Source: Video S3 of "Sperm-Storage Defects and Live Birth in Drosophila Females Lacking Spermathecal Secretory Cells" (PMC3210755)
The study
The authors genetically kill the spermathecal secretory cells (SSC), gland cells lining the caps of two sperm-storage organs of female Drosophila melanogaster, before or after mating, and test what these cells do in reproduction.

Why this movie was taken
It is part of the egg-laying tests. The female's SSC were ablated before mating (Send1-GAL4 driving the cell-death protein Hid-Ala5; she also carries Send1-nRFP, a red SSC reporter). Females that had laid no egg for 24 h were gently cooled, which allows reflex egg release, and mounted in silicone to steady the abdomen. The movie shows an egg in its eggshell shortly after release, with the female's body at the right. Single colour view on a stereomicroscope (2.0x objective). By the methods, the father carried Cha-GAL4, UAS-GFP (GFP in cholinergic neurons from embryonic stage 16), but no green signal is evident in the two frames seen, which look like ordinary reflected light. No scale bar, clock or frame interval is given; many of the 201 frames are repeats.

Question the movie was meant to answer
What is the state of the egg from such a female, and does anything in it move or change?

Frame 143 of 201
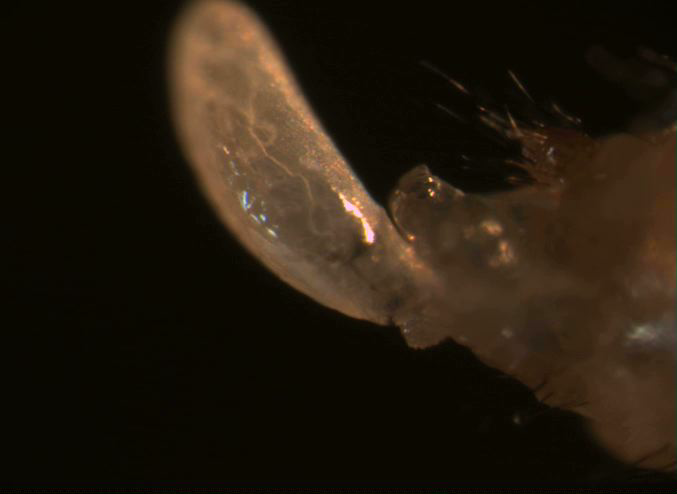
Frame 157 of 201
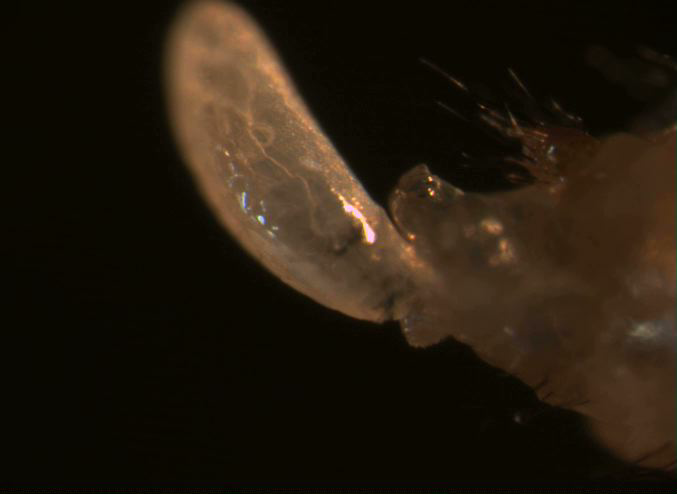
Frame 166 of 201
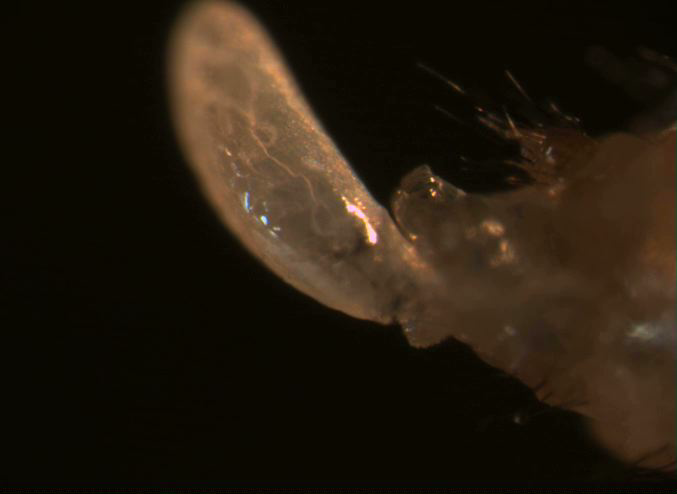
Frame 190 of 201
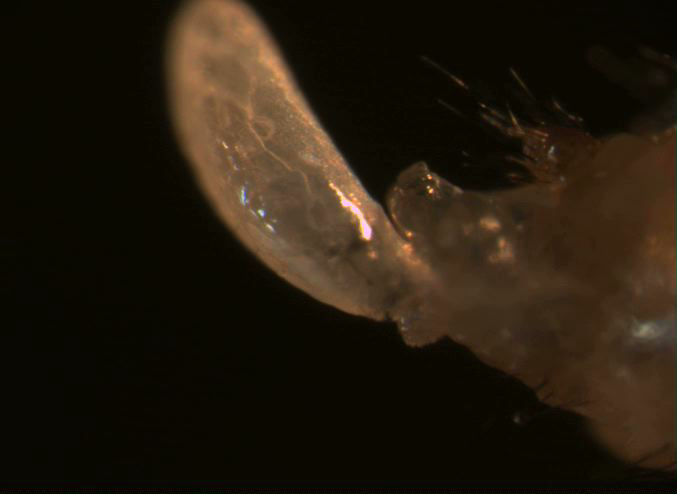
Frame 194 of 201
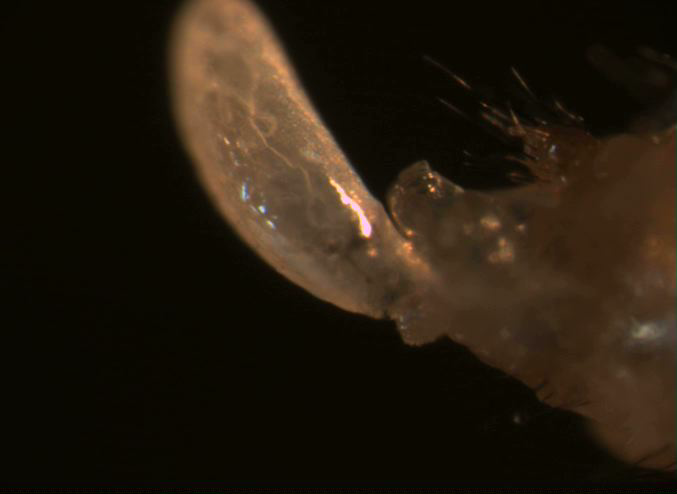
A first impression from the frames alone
The embryo makes one local pull inward and then returns, probably its own muscle contraction. Frames: the seam next to the held end is sharp before the event and blurs near frame 157, as the dark-edged tissue draws into the egg. Both are largely restored in the following frames, while the middle of the tube and the side loop keep their places. Knowledge: late Drosophila embryos make muscle movements in bouts separated by pauses. Inference: a displacement that reverses, is strongest at one end and spares the tube fits muscle shortening in a living animal, perhaps head or pharyngeal retraction of the kind used in hatching. It occurs once, and the mother's grip partly hides that end, so a squeeze from the gonopore remains possible.

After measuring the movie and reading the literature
Unborn fly larva makes one brief head tug
In one fly embryo still in its shell, just pushed out of a mother lacking certain gland cells, the tissue at the held end makes one short tug into the egg and relaxes, as the authors' own video legend already says in general terms (movements of mouth hooks and trachea).

First, what cannot be tested here. There is one embryo and one bout, with no clock, no muscle signal and no normally laid control egg; the paper's two other movies are of sperm by their legends. Cause and duration therefore stay open.

What is seen is clear. The egg holds a late embryo whose moving end lies in the mother's gonopore. This is probably the head, because flies push eggs out tail first (established knowledge) and because in the paper's Figure 4B, another embryo of this kind, the densest neural label is at the held end. The file contains 45 different images, each mostly held for four or five frames. I registered each image to the one before, using only parts of the egg away from the held end. Five of 44 transitions, images 147 to 166, show strong internal deformation there, peaking at 4.1 px; the other 39 never exceed 1.4 px. The dark patch travels about 5 px into the egg and returns to within 1 px. The thin seam blurs and reforms.

Some measurements are less tidy than the first reader's account. The dark material at the tip does not trace a simple in-and-out path, and the middle of the tube moves slightly. Local shifts of 1.5 px would be missed, so 'rest' before and after means rest within about 2 px.

The serious rival is a squeeze by the mother. She is not motionless, and outside the bout small deformations of the held end do rise with her movement (rho about 0.55). But during the bout her ovipositor and flap moved no more than usual, and when they moved as much or more at other times, six and nine times respectively, the held end changed by at most 1.4 px. Focus and drift are excluded. I conclude that the embryo itself very probably moved. That muscle did it, and that it is a head or pharyngeal retraction related to hatching, is inference.

The finding is not new. The legend of this video says that movements of the larval mouth hooks and trachea are visible through the shell. Figure 4B is a still, Figure S1 tests gland-cell death and Table S1 counts sperm. Head twitching and bursts of movement are known in ordinary late embryos (also 15). What I add is a measurement: in this clip, the reported movement is one local bout.

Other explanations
1. Squeeze by the mother on a passive embryo, about 6%. For: the moving end is in her grip, she is only cooled, and outside the bout small held-end deformation does rise with her movement (rho about 0.55). Against: her visible parts were no more active in the bout, and larger movements at other times gave at most 1.37 px versus 4.09 px. A hidden internal squeeze remains untested. 2. Drift, roll or focus, about 1%. For: the field drifts by 14 px or more. Against: survives registration that excludes the moving region, neighbours equally sharp. 3. Stored repeats or compression, under 1%: repeats are exact holds and the bout spans five different images. 4. Gut or visceral movement of the embryo as a contributor: the middle and near tube move slightly, but patch and tip move most. This would still be the embryo's own movement.

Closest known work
PMC3210755 (source, passages and Methods opened): nearest; same movie, same movement stated in words, not measured. PMC3631234 (passages opened): twitches from about 15 h and episodic nerve-driven bursts from about 17 h after laying; same kind of behaviour in ordinary embryos. PMC3998915 (passages opened): 'muscle contractions: head begins twitching' as a stage-17 milestone in laid eggs. PMC4736026 (passages opened): wild-type embryos bend the anterior region before tracheal gas filling. What is left as new: only the measurement that the stated movement is one local out-and-back bout in this one clip. Seven searches found no paper measuring movement in a retained D. melanogaster embryo.

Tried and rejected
Drift and shell roll (registration; registration without the held end); focus; stored repeats; coupling to the mother's movement, tested over all 44 transitions and found weak and far too small. Injection by correlation loss was uninformative; replaced by an optical-flow injection that detects 3-4 px but not 1.5 px. Other bouts: none above 1.37 px in the 39 other transitions. My earlier statement that the mother is still was too strong: she moves, but not more than usual during the bout.

